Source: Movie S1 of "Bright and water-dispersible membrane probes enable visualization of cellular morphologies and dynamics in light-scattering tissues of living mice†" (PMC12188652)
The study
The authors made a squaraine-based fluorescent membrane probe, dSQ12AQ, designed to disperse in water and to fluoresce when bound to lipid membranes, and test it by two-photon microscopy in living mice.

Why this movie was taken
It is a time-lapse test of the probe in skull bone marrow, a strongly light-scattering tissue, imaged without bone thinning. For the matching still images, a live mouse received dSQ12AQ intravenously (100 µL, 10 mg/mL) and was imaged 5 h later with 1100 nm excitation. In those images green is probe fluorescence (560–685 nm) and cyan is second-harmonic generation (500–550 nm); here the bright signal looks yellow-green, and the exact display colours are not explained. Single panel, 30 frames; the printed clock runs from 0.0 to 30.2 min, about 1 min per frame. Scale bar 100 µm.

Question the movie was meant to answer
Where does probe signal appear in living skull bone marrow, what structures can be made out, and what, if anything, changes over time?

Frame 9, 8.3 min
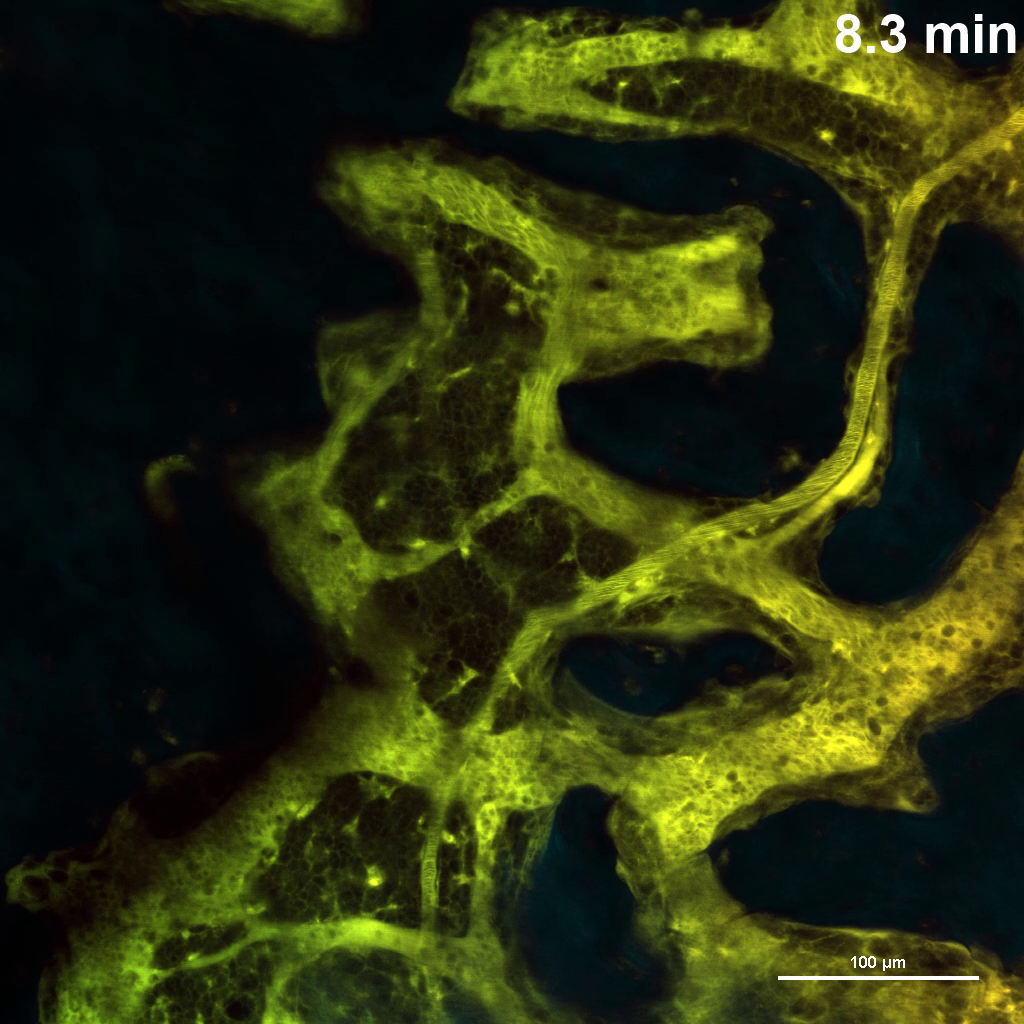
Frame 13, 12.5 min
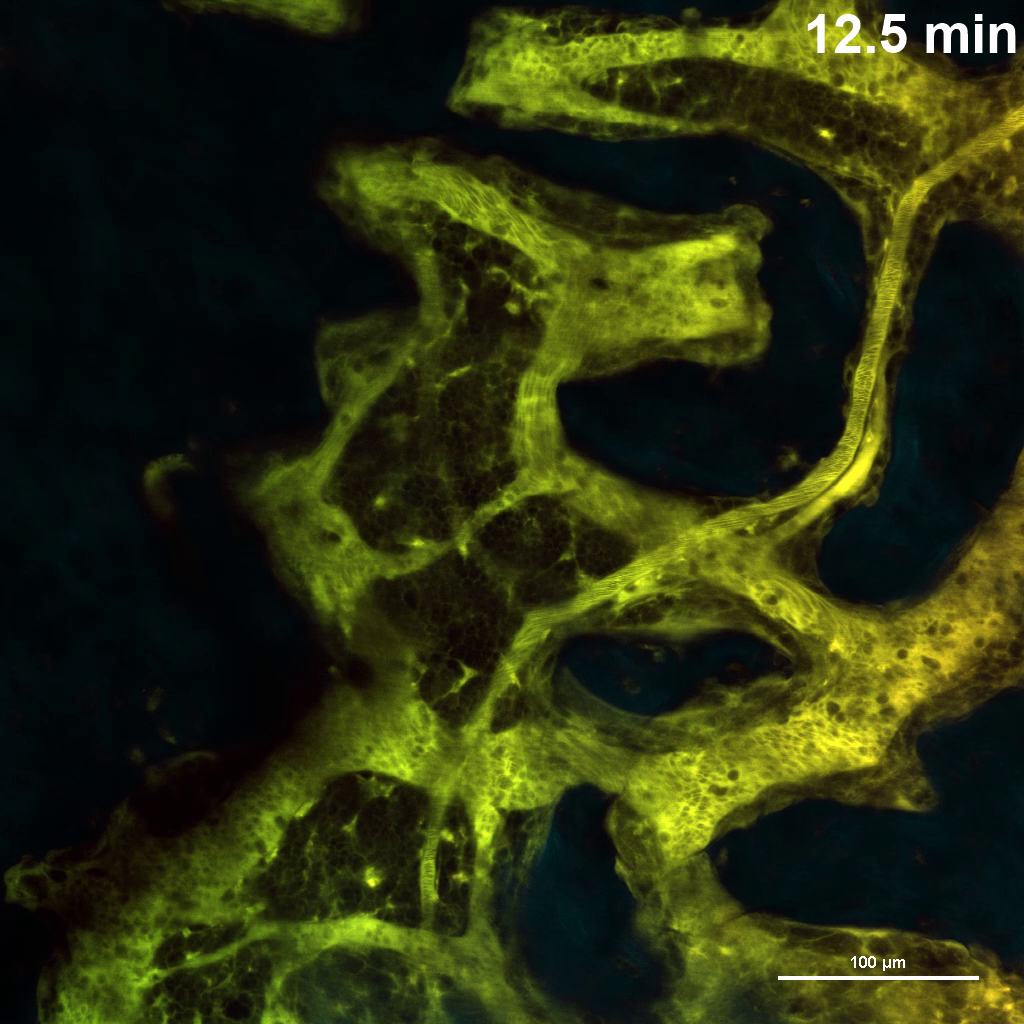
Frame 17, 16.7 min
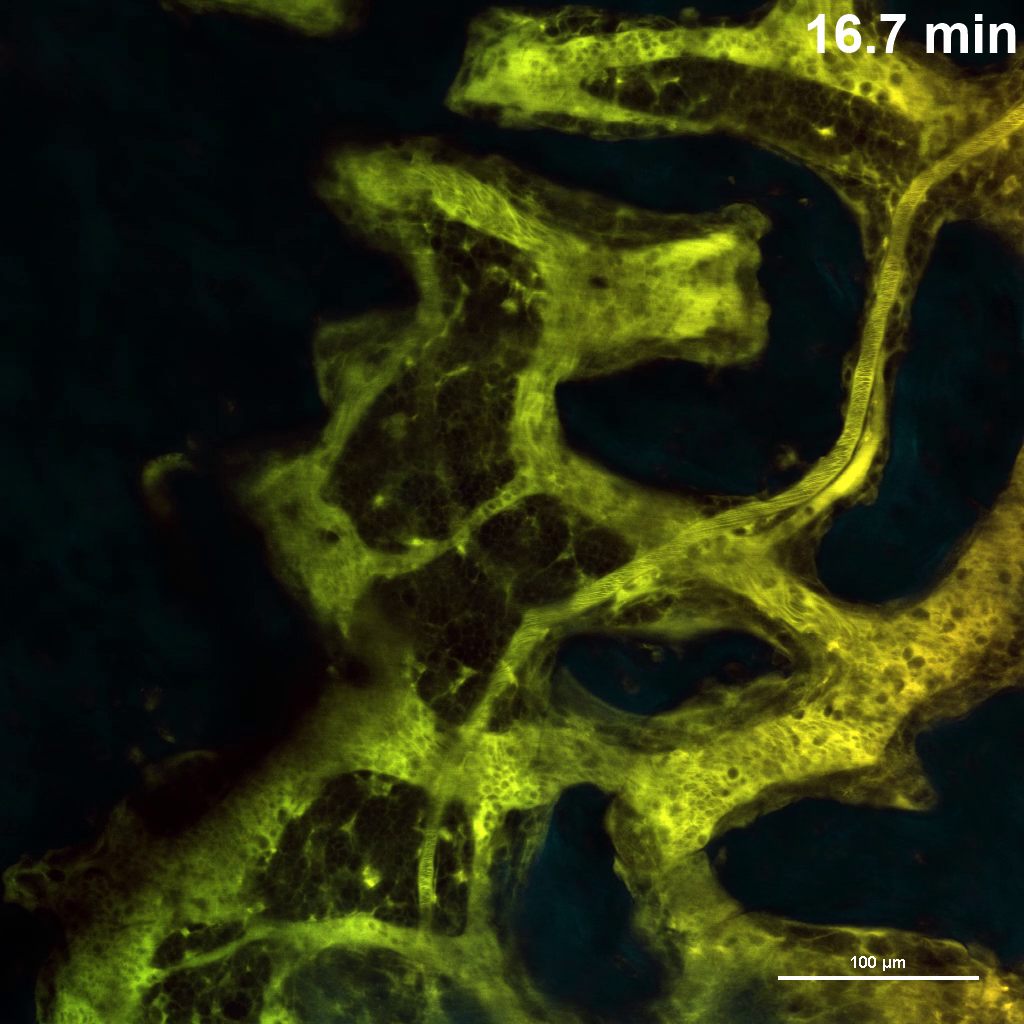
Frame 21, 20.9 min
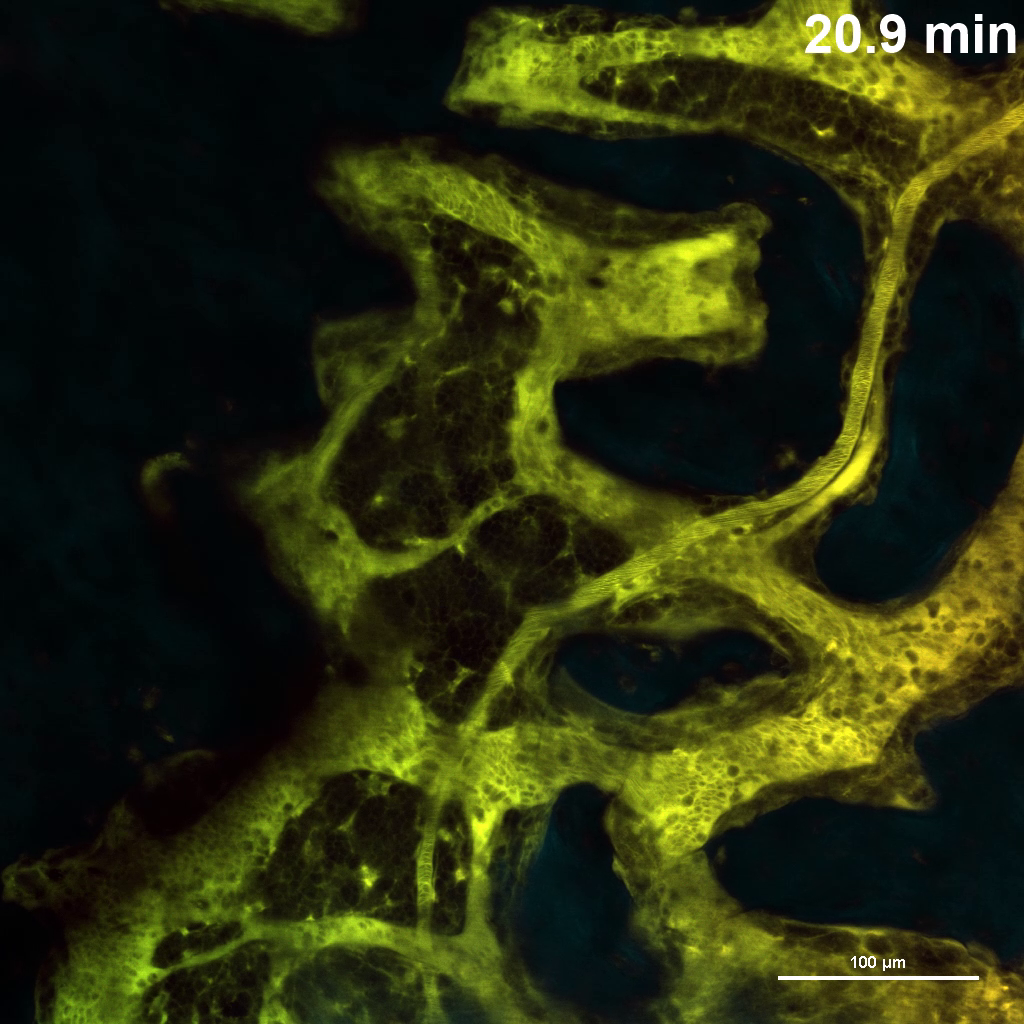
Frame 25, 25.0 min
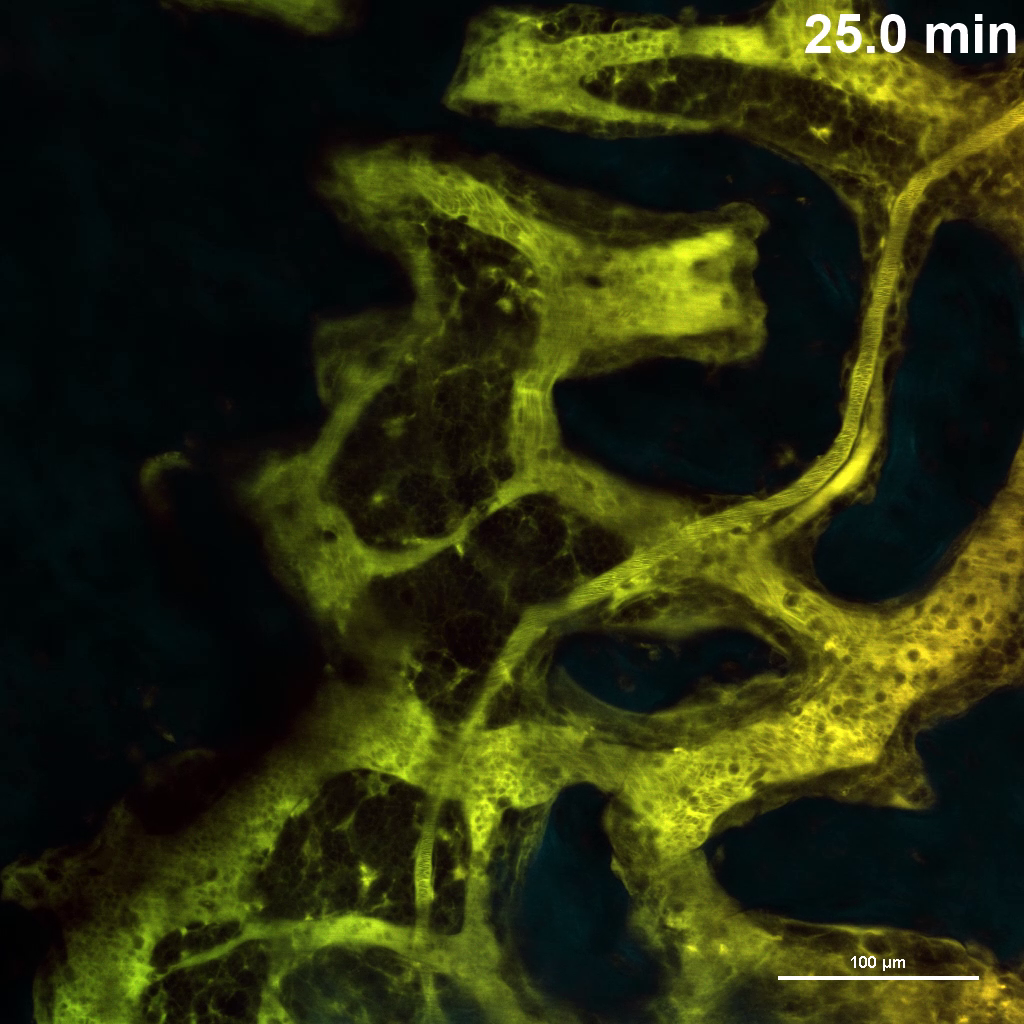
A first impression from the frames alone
A dead-end sinusoid segregates plasma from blood cells, then partly refills. Seen: a smooth bright layer at the blind end spreads toward the open side, reaching over a third above its starting signal by 21.9 to 25.0 min. The small cell outlines are pushed to the open side and partly return at 26 to 30 min. Neighbouring marrow dims over the same interval, so this is not a global gain. Inference: cells bypass a near-stagnant pocket while probe-bearing plasma stays, by plasma skimming, local sedimentation or very low shear. A segment can therefore look brighter with no new probe arriving, which is a trap for perfusion or leakage measurements. Such reversible cell-poor pockets might also give marrow cells a different oxygen environment, but that is speculation.

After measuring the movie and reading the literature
A marrow blood pocket briefly loses its cells
In one blunt-ended blood space of a living mouse's skull marrow, the small dark cell outlines thinned to about half for a few minutes while the pocket grew brighter, then partly came back; this happened once, in one mouse, and the cause is untested.

Cause, closure and plasma identity are untested: there is no red-cell, plasma or platelet label, full z-stack or video-rate record. What follows is one event in one pocket of one mouse.

Blood in a marrow sinusoid is a crowded mixture of cells and plasma. Here the blunt end of one wide sinusoid briefly becomes cell-poor. Early on, dark round cells crowd it up to a small bright zone. Dark spots in the blind-side half then fall from 24.0 to 10.8 per frame by frames 22-25 and recover to 17.2. The fall holds at three thresholds; recovery is weak at the strictest. A fixed window brightens by 25% and returns to within 2-8% of its start. A core selected for its response rises 37%. None of 95 bright-vessel windows rises more than 4%. Among five areas counted, only this one clears, although a lower-left area brightens by 4-16% with its cells intact, so brightness alone is not proof.

File s001 has the same field, clock and almost the same drift, so it is probably another plane of the same stack. The pocket brightens there too, by up to 31% (r = 0.83). Its count falls less, from 25.0 to 17.2, and does not recover. This supports a change in the lumen over a focus shift, but it is not a repeat.

The cleared zone reaches the brightness previously seen only in gaps between cells, so I infer that bright plasma replaced dark cells. The brightest values also rose, which this does not fully explain. Flow blur alone would conserve mean brightness. A transient clot is not excluded: texture became somewhat more persistent at frames 22-26, far less than in solid tissue.

Parts of the first reading fail. Cells are not shown to be pushed to the open side, where counts stay flat. The change comes in bursts. Near-stagnation came out against: the cell pattern is almost unrelated from one minute to the next in the main plane, and well below parenchyma in s001. Skimming, settling and upstream changes cannot be separated.

The paper does not report the event in the text or in the figures opened. It attributes the net-like vascular signal to blood-cell membranes; this pocket suggests that plasma-bound probe also contributes.

Red-cell density is known to vary among marrow sinusoids (PMC7156750). What is left as new is its change over minutes within one pocket, seen once. Oxygen effects were not measured.

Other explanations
1. Faster flow that blurs cells without removing them (about 10% as sole cause). For: horizontal streaks in the clear zone and fewer detectable spots. Against: blur preserves the mean, yet the window rose 25% while bright vessels dimmed.
2. Focus change (about 7%). For: lateral drift of about 3.7 um makes z drift plausible and cross-plane correlation falls from 0.715 to 0.617. Against: drift is smooth while signal jumps and reverses, both planes brighten together, and the far wall edge stays within 735-749 px. A z-stack was not available.
3. Platelet-rich or fibrin clot, perhaps laser-induced (about 9%). For: smooth, bright, cell-excluding; residual texture between neighbouring frames rises to 0.17-0.39 within frames 22-26. Against: parenchyma is 0.69-0.87 then, a few dark cells appear at frame 23 and are gone a minute later, and cells re-enter. No platelet label.
4. New probe or local gain (about 4%). For: one lower-left area also brightened, x1.04-1.16. Against: that area kept its cells and was brightest at other times; bright vessels dimmed.
Settling is a sub-mechanism, undecided: s001 stays bright longer (x1.23 against x1.08 at frame 28), but depth order is not stated.

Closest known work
Nearest opened: PMC7156750, line-scan hemodynamics in mouse calvarial marrow; sinusoids 20.8 um wide, 0.2 mm/s, red-cell density 44.8% (29.5-50.7). Same: tissue, and variation of red-cell density among sinusoids. Left as new: a minutes-long fall and partial recovery within one blunt pocket (one event), not found in the passages read.
PMC5735140 (opened): long-term femoral marrow vessel imaging; passages read concern structure and perfusion.
PMC6211653 (opened): megakaryocyte protrusions in sinusoids; no such event in passages read.
PMC11480766 (opened): hematocrit partitioning and lingering red cells in a microfluidic network; same physical class, different system.
PMC4552763 and PMC4065105 (not opened, abstract openings only): plasma-cell separation and uneven red-cell distributions at bifurcations.
An intravital marrow flow paper recalled from memory could not be opened. Older in vivo marrow microscopy is poorly covered, so absence of a match is weak evidence.

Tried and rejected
Global gain, bleaching, saturation and lateral drift were tested and do not explain the rise. Displacement of cells into the open half was tested by counting and not found. Counts were repeated at three thresholds in both planes. This corrected my earlier statement that no other area changed: a lower-left area brightens with flat counts and the right-hand sinus dips slightly. Stagnation was tested by minute-lag texture correlation, with parenchyma as positive control and the neck as fast-flow control; an earlier persistence measure was inflated by fixed structures and was replaced. Focus change was tested with the second plane and the far wall edge. The first run of the window test printed nothing and was rerun as a check.

